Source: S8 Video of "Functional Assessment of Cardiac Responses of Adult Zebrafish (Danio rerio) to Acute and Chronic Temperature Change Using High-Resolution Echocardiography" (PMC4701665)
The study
The authors use high-frequency ultrasound to measure heart structure and function in living, anaesthetised adult zebrafish kept long-term at 28°C (warm-acclimated) or 18°C (cold-acclimated), each imaged at both temperatures.

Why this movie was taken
It is one of the example recordings of a cold-acclimated fish at its own acclimation temperature, 18°C. The fish (about 3.8 cm long) lies ventral side up under the probe, anaesthetised with MS-222 plus isoflurane. Single panel, longitudinal-axis B-mode: grey level shows echo strength, with no dye or colour flow. Printed cyan labels mark ventricle, atrium and bulbus arteriosus. The depth ruler at right runs from 3.9 to 7.9 mm, labelled every 1 mm. The player bar shows 100 frames and "1/2X"; no clock is printed. The study used 20 to 120 frames per second; the rate for this clip is not given.

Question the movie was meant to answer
How do the outline and size of the ventricle change over the heartbeat in a cold-acclimated fish at 18°C?

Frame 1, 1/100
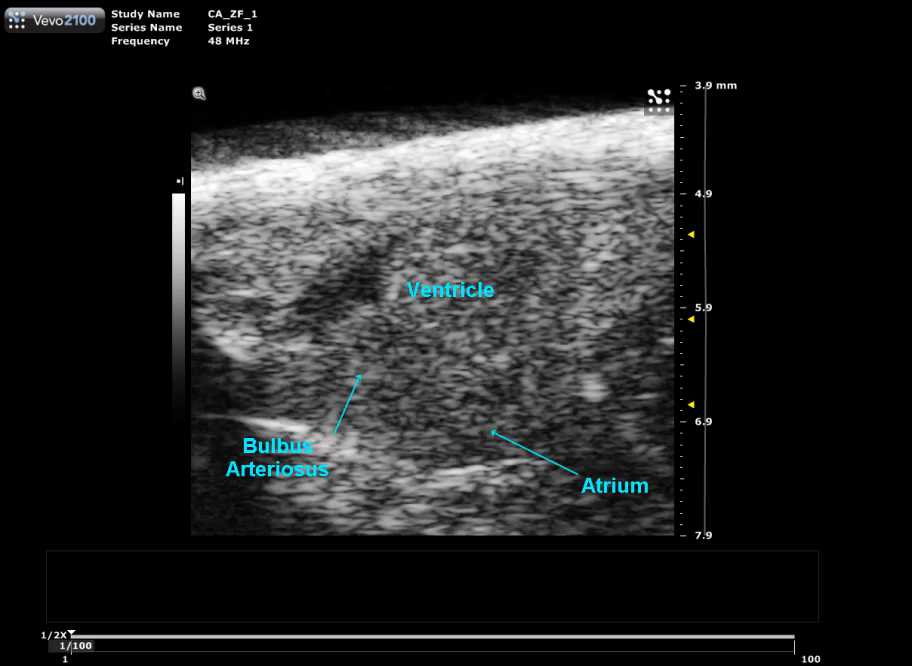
The zebrafish heart is a two-chambered pump in series. Venous blood enters the thin-walled atrium, which fills the ventricle through an atrioventricular valve. The spongy, trabeculated ventricle then ejects into the bulbus arteriosus, an elastic outflow chamber that smooths pressure toward the gills. Pacemaker cells near the venous inflow set the rate. Cooling generally slows their firing, along with the calcium cycling and cross-bridge kinetics of cardiomyocytes; weeks at 18°C may allow partial compensation. This recording asks how far the ventricle of such a fish, under anaesthesia, changes shape and volume with each beat.

Here the heart lies beneath the strongly reflecting ventral body wall, with the ventricle nearest the probe, the atrium deeper (dorsal) and the bulbus on the headward side. The ventricle is finely speckled with no clear dark lumen, as expected if trabeculae and blood rich in nucleated red cells both scatter 48 MHz sound. An echo-poor wedge borders its headward surface, probably pericardial fluid, which makes that edge the easiest to follow. The ventricle's other borders, and those of the atrium and bulbus, are indistinct. A single frame cannot fix the cardiac phase; a change in the wedge and the ventricular outline should reveal filling or ejection.

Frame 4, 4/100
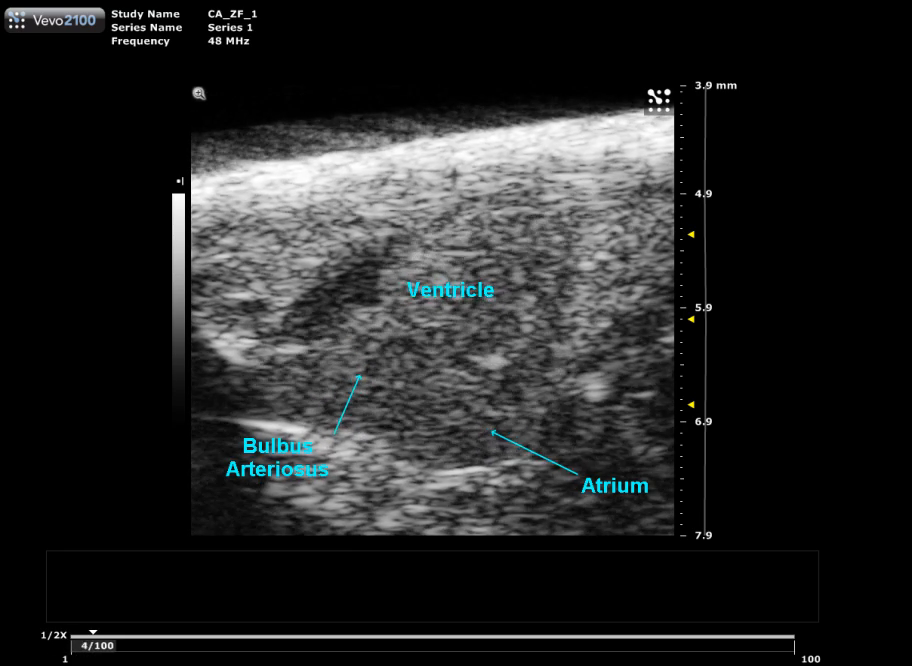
The ventricle is probably holding near its emptied shape, between ejection and refilling. Its headward border moves by no more than about 0.03 mm, and the presumed pericardial cleft stays long and wide rather than closing. Muscle still contracted at the end of ejection, or relaxing with the atrioventricular valve still shut, would hold the outline like this. Colour-flow imaging of a cold-acclimated fish at 18°C in the same study shows such a gap, with little flow through the ventricle between outflow and the next inflow. No flow is displayed here, so the phase remains an inference.

The small visible change lies ahead of the heart: the bright reflector and nearby tissue slide by about 0.04 mm headward and dorsally while the body wall holds still. That carries the headward side of the cleft with it and should not be read as filling. A compact echo between ventricle and atrium strengthens without changing position. It may be atrioventricular valve or annulus tissue facing the beam, but its leaflets cannot be resolved.

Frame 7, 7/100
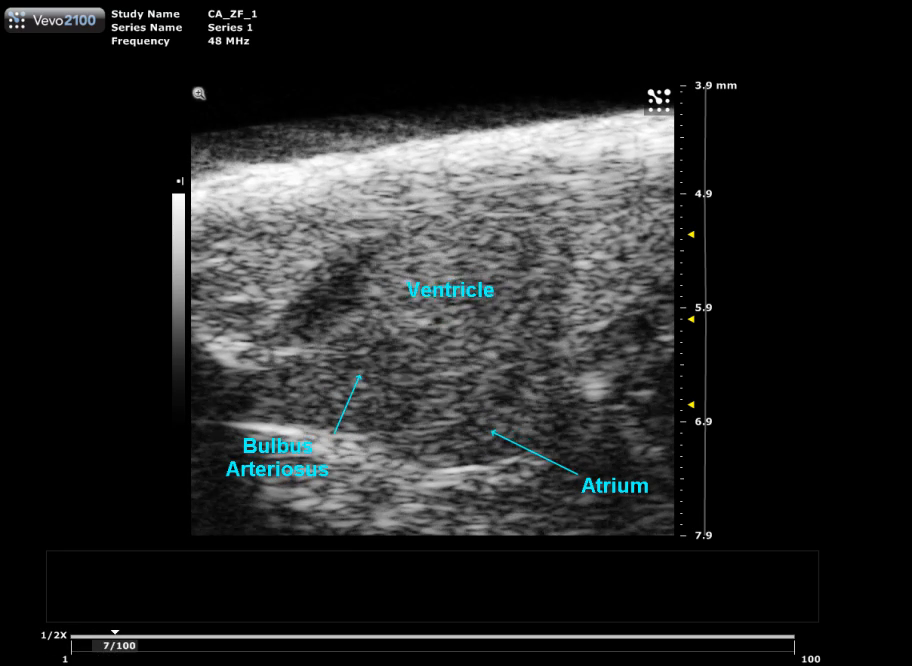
The ventricle begins to refill. Its headward border is still at first, then advances about 0.14 mm toward the bulbus side within the last two frames, and the presumed pericardial cleft narrows beside the mid-ventricle. The body wall stays in place and the nearby reflectors shift much less, so this is cardiac motion. An abrupt start fits the early filling step, when relaxing myocardium yields and the atrioventricular valve opens under atrial pressure. The heart could also be swinging through the imaging plane, since the other ventricular borders are hard to read and no volume can be measured.

The compact echo between ventricle and atrium fades as this advance begins and is gone by the end. Such timing argues against fixed annulus tissue, which I suggested earlier. A mobile valve that was closed across the beam and then opened would fit, as would trabeculae or red cells changing their backscatter, but the source cannot be identified. Neither atrial emptying nor bulbar expansion is resolved.

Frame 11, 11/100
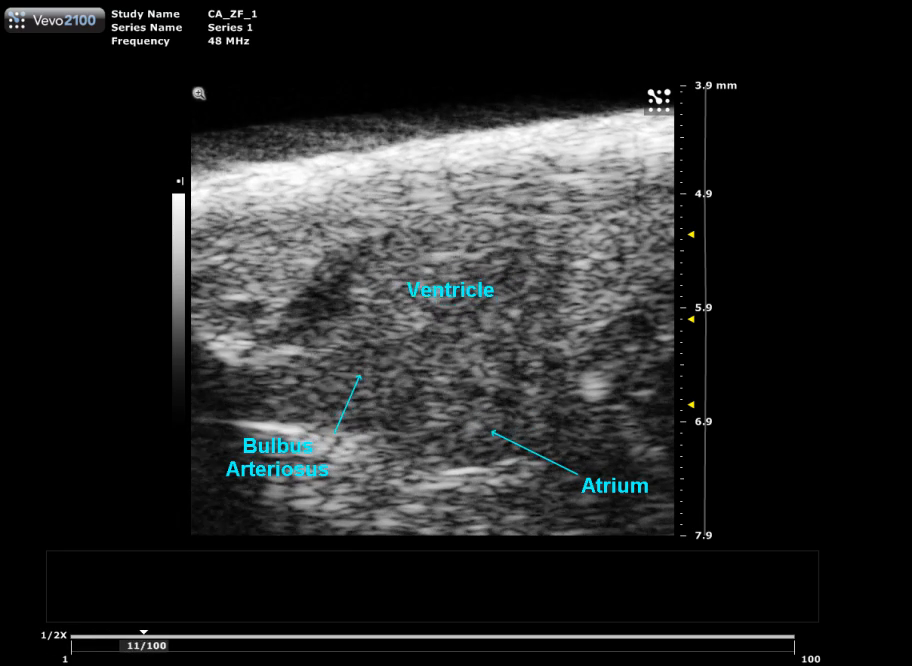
The ventricle finishes this early filling step and then slows. Its headward border gains about another 0.1 mm on the presumed pericardial fluid, nearly all of it in the first two frames, and then almost stops; no inward recoil follows. A relaxed ventricle would behave this way once the pressure difference from the atrium had nearly run out, although a pause in a swinging heart would look the same.

The clearest change in echo strength is at the advancing border itself, where ventricular tissue replaces the echo-poor fluid. The ventricle's ventral and headward part already scattered more sound than the region dorsal to it, toward the bulbus and atrium, and that difference does not grow here, so it gives no evidence of blood shifting between chambers. The compact echo between ventricle and atrium stays absent. The atrium and bulbus show no measurable change in size, so neither atrial emptying nor ejection can be claimed.

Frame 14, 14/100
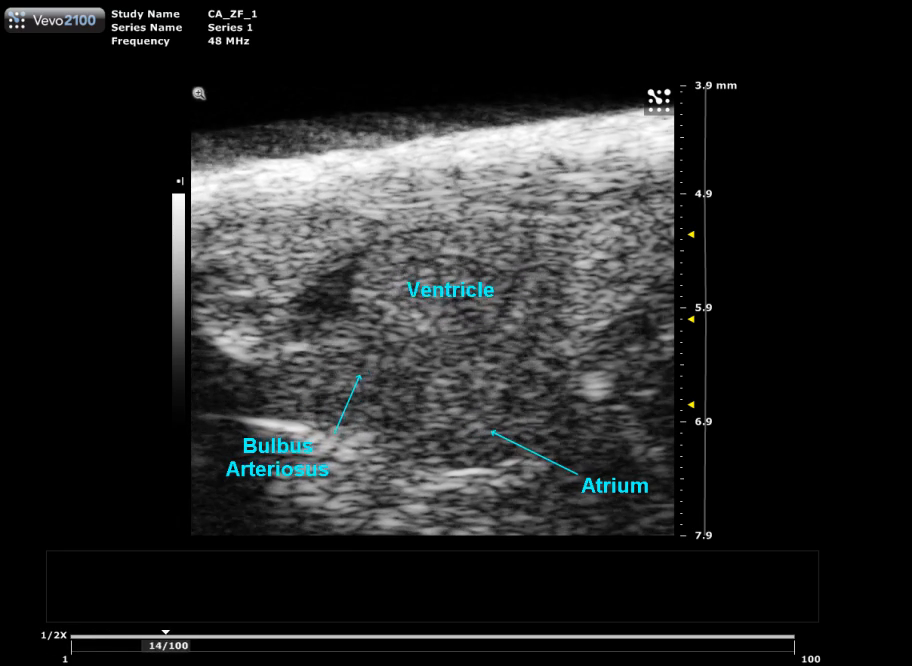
The ventricle pauses, partly filled. Its headward border stays within about 0.03 mm, and the presumed pericardial space keeps nearly the same area even though it now looks like a compact triangle. This fits a slack middle part of filling, in which little blood crosses the atrioventricular valve, rather than further swelling or the start of ejection. A faint curved outline suggests a ventricular dome beneath the body wall, but it gives no second measured border.

The shape change comes mainly from outside the heart. The tissue headward of it, including the bright reflector beside the bulbus, shifts about 0.04 mm caudally and ventrally, and the reflector becomes more compact and tilted; the body wall stays put. That tissue crowds the narrow upper part of the space and makes it look steeper. A breathing movement or a tug from the heart or its vessels could cause the shift, and this movie cannot separate them. Neither atrial shrinkage nor bulbar expansion can be measured, and the ventricle shows no clear inward motion.

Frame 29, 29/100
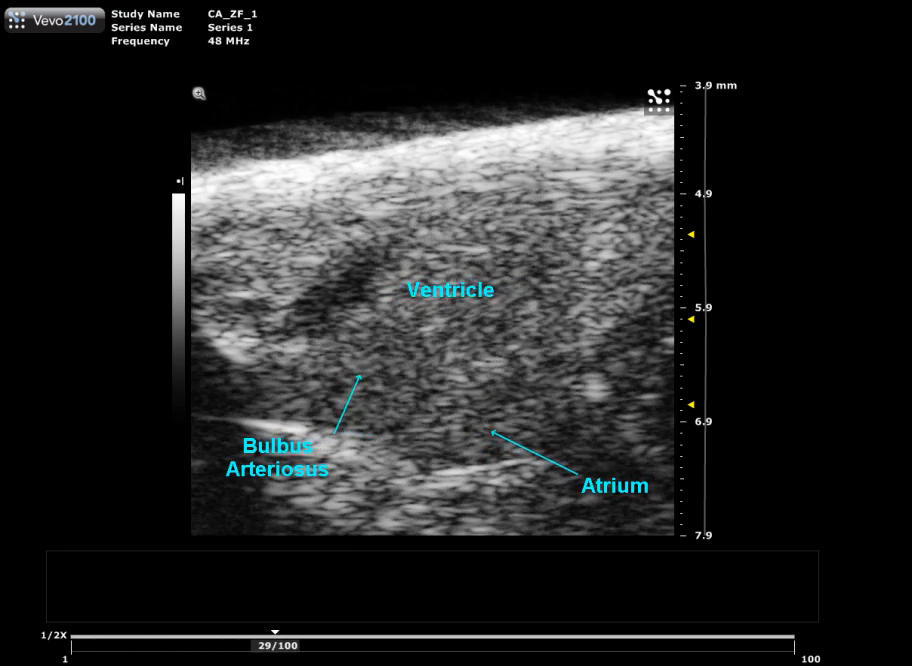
The ventricle completes its filling and then contracts. Its headward border stays nearly still at first, advances about 0.2 mm with most of the gain in a few frames, and squeezes the presumed pericardial space into a small steep triangle with about 40% less area. A late, quick push of this kind fits atrial contraction; in zebrafish generally, filling occurs mainly during atrial systole (PMC5278526). The border then recoils about 0.4 mm within five frames, and the space reopens as a long oblique cleft reaching toward the body wall, which fits ejection.

A patchy echo appears between ventricle and atrium with the late push. As the cleft opens, the echo moves about 0.3 mm ventrally and is still present at the end, now more compact. The headward and dorsal sides therefore draw toward each other, which supports shortening muscle over a simple sideways swing, although rotation could add to it. The echo probably comes from atrioventricular valve or adjoining tissue carried by the contracting ventricle. The caudal tissue also shifts caudally by less than 0.1 mm, so part of the recoil may be movement of the whole heart. Atrial and bulbar volumes remain unreadable, so stroke volume cannot be inferred.

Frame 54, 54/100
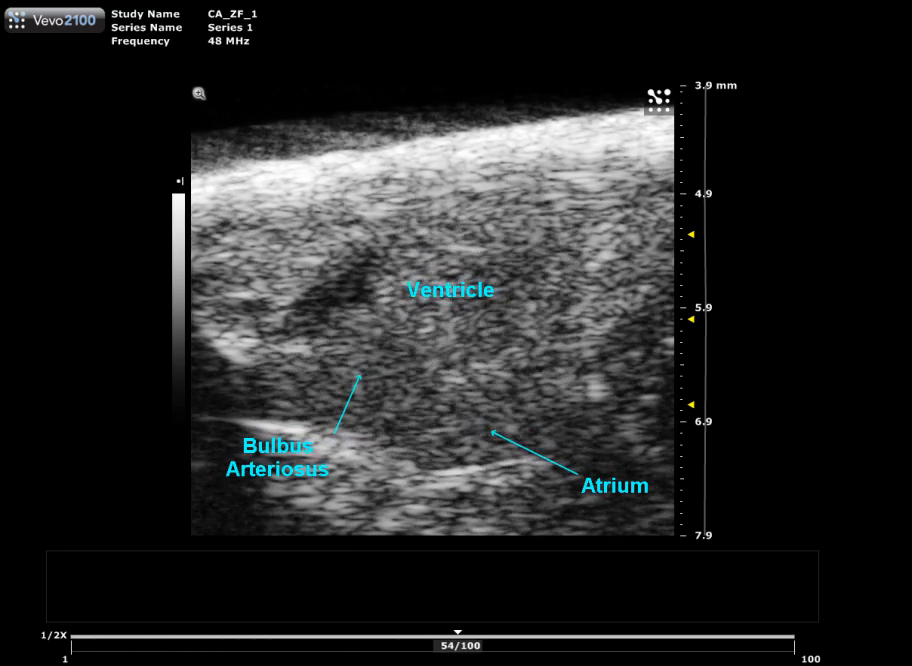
The ventricle completes one whole beat and returns to nearly the same flattened outline, with no lasting dilation, shrinkage or drift. Its headward border first holds beside the long pericardial cleft, then advances about 0.2 mm in a few frames, almost pauses, and makes a second quick advance of about 0.15 mm that leaves a small, steep fluid pocket. It finally recoils almost 0.4 mm and the cleft reopens. Relaxation with early filling, a slack middle period, an atrial push and ejection would give this order. While the headward border holds, reflectors in the caudal part of the ventricle creep about 0.1 mm headward, so the chamber probably keeps tightening after the shoulder has stopped.

The echo between ventricle and atrium is bright and compact while the cleft is long, vanishes as early filling starts, stays absent through the pause, and returns as scattered patches with the last push before moving ventrally again. It is thus present from late filling through the emptied phase. Atrioventricular valve tissue closed across the beam would follow this schedule, although reoriented trabeculae or red cells remain possible. The border and echo return to the same phase after about 25 frames, but without a frame rate neither heart rate nor stroke volume follows.

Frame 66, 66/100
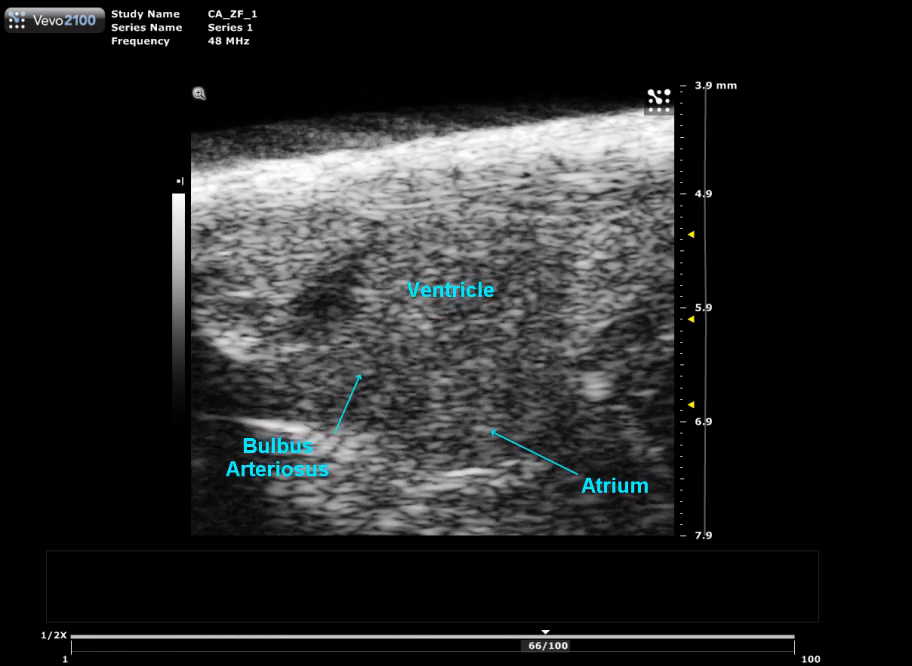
The ventricle finishes emptying and then starts to refill, with no lasting dilation, shrinkage or drift. Its shoulder first flattens a little further, and the presumed pericardial cleft lengthens toward the body wall and stays open. The headward border then advances about 0.2 mm, mostly in three or four frames, and slows, leaving a smaller, fainter pocket beside the mid-ventricle. This fits the end of ejection followed by early filling, so the slimmer cleft reflects a fuller phase, not a larger heart.

While the cleft is long, reflectors near the faint curved caudal edge of the ventricle move about 0.1 mm headward although the headward border is nearly still. That suggests continued shortening of the caudal part, but the reflectors fade with refilling and cannot serve as a complete opposite wall. Rocking through the plane may still contribute.

The compact echo between ventricle and atrium is bright while the shoulder is flat and is gone once it rounds again. An atrioventricular valve closed during ejection and opened by filling would behave this way, though shifting trabeculae or red cells could too. Atrial and bulbar volumes remain unreadable.

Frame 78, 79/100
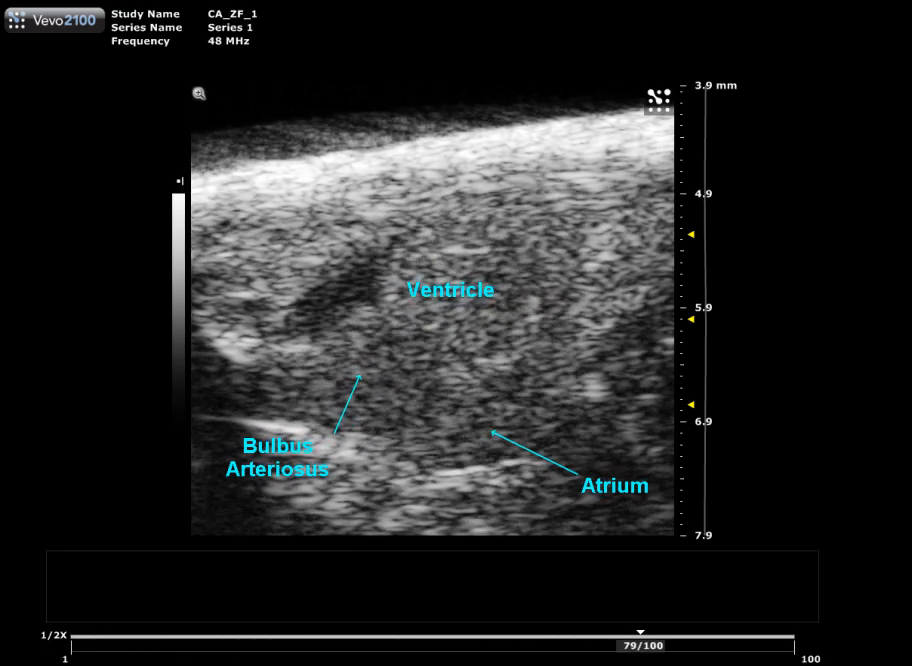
The ventricle ends its pause, fills quickly and contracts, again without lasting dilation, shrinkage or drift. Its shoulder advances only slightly at first and then rounds by about 0.15 mm in a few frames, until the presumed pericardial fluid is only a small, steep pocket. The border then recoils about 0.4 mm in roughly five frames, and the fluid opens into a long, sharp oblique cleft reaching toward the body wall. This probably marks an atrial push that tops up the ventricle, followed by ejection. The surrounding reflectors shift far less than the border. The faint caudal edge has softened again, so it offers no complete opposite wall for measuring volume.

A patchy echo flares between ventricle and atrium when the pocket is smallest. It then moves about 0.3 mm ventrally and condenses into a compact echo that is still present beside the long cleft. This supports my suggestion of a closed valve held across the beam through ejection and drawn ventrally by the contracting muscle; late atrial inflow may add to the first patchy flare. Its ventral movement as the headward border retreats makes rocking alone less likely. The bulbus shows no measurable expansion.

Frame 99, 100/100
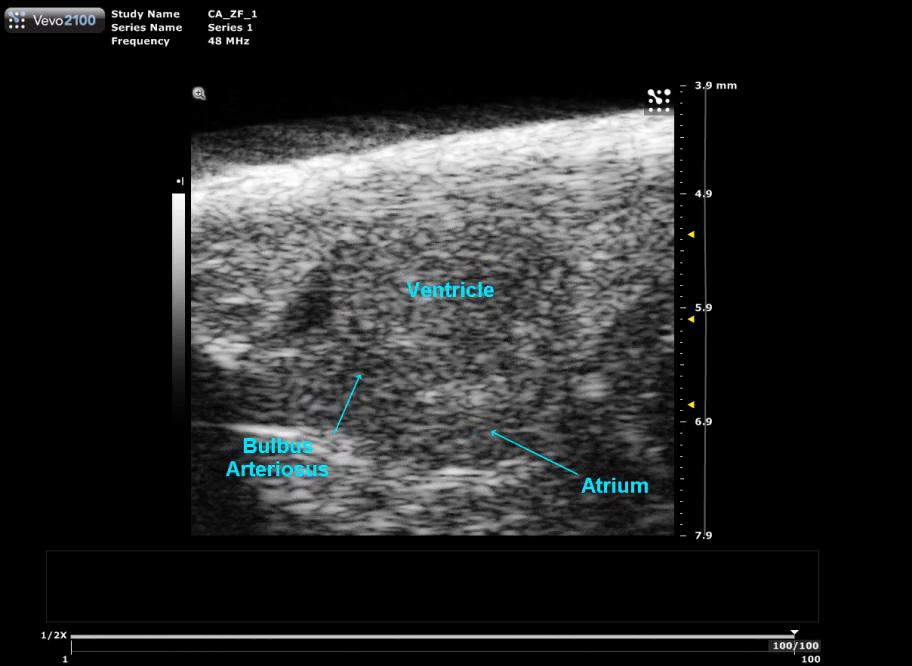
The ventricle refills and ends the recording near its fullest shape. From its flattened, emptied outline, the headward border first holds, then advances about 0.2 mm and shortens the long pericardial cleft. It changes little for about eight frames before a quick last advance of about 0.15 mm rounds the shoulder and leaves a compact, steep pocket. Early filling, a slack pause and a push from atrial contraction would give this sequence; in zebrafish generally, filling occurs mainly during atrial systole (PMC5278526). Rocking through the plane may still contribute.

The compact echo between ventricle and atrium persists while the border holds, disappears as early filling starts, and returns as patches only with the last advance. Its absence through most of filling fits an open atrioventricular valve, and its return fits late inflow or the valve turning to close, though no leaflet or atrial shrinkage is resolved.

The ventricle returns to a familiar shape without lasting dilation or drift, so beating is sustained at 18°C under anaesthesia. Its outline changes most clearly at the headward shoulder, but volume and rate remain unmeasurable here.

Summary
The zebrafish ventricle fills from the atrium and ejects into the elastic bulbus arteriosus. In this cold-acclimated fish it beat regularly, about four times in the clip, one beat lasting about 25 frames by the player's counter (24–26 at different landmarks). The presumed pericardial cleft at the headward shoulder is fully open at about counts 1–5, 28–35, 53–61 and 77–84.

Each beat probably runs as follows. The emptied ventricle holds still beside the open cleft (frames 1–4). Relaxing myocardium then takes in blood, and the border advances about 0.2 mm in a few frames (about 5–9). It almost pauses (about 10–20; again 38–45), then makes a quick last advance (about 22–24, 47–49, 72–74 and 98–100) that fits atrial contraction. Ejection follows as a fast recoil of about 0.4 mm (about 25–29, 50–54 and 75–79). There was no lasting dilation or drift.

A colour-flow recording with the same fish label at 18°C (S17) shows the matching order: brief strong inflow, outflow, a quiet gap, then weaker inflow lasting until the next burst.

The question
The movie answers this partly. The ventricular outline changes most at its headward shoulder: flattened beside a long oblique cleft in frames 1 and 29, rounded beside a small steep pocket at the end (clock 100). This border moves about 0.4 mm along the body axis. As it retreats, an echo on the ventricle's dorsal side moves about 0.3 mm ventrally, and caudal reflectors later creep about 0.1 mm headward. Parts of the outline therefore converge, so contraction explains more than rocking, though the whole heart also shifts slightly.

Size is not answered: no continuous opposite wall can be traced, so diameter, stroke volume and ejection fraction remain unknown. At the study's 20–120 frames per second, 25 frames per beat could mean anything from 48 to 288 beats per minute.

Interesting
1. *Filling has two steps.* The border advances, pauses, then advances quickly again in every complete beat. Early filling and a later atrial push would explain this, and S17 supports it. In zebrafish generally, filling occurs mainly during atrial systole (PMC5278526). Confident of the sequence, fairly sure of the cause. Pulsed Doppler of atrioventricular inflow with ECG would show whether cold changes the balance.

2. *An echo between ventricle and atrium follows the valve's expected schedule.* It appears as patches at the last filling step, moves ventrally during ejection, stays compact while the cleft is open (frame 29 onward), and vanishes as early filling starts (frame 7). A closed atrioventricular valve, or annulus tissue carried by contraction, would fit; changing backscatter from trabeculae or red cells could too. Moderate confidence. High-frame-rate imaging with simultaneous Doppler would test it.

3. *Tissue ahead of the heart moves twice per beat.* It shifts by about 0.05 mm every 12–13 frames, reaching its headward extreme near each filling step. The filling ventricle may push it, or breathing movements may run at twice the heart rate. Low confidence in either. Recording the gill covers with ECG, then changing heart rate with atropine, would separate them.

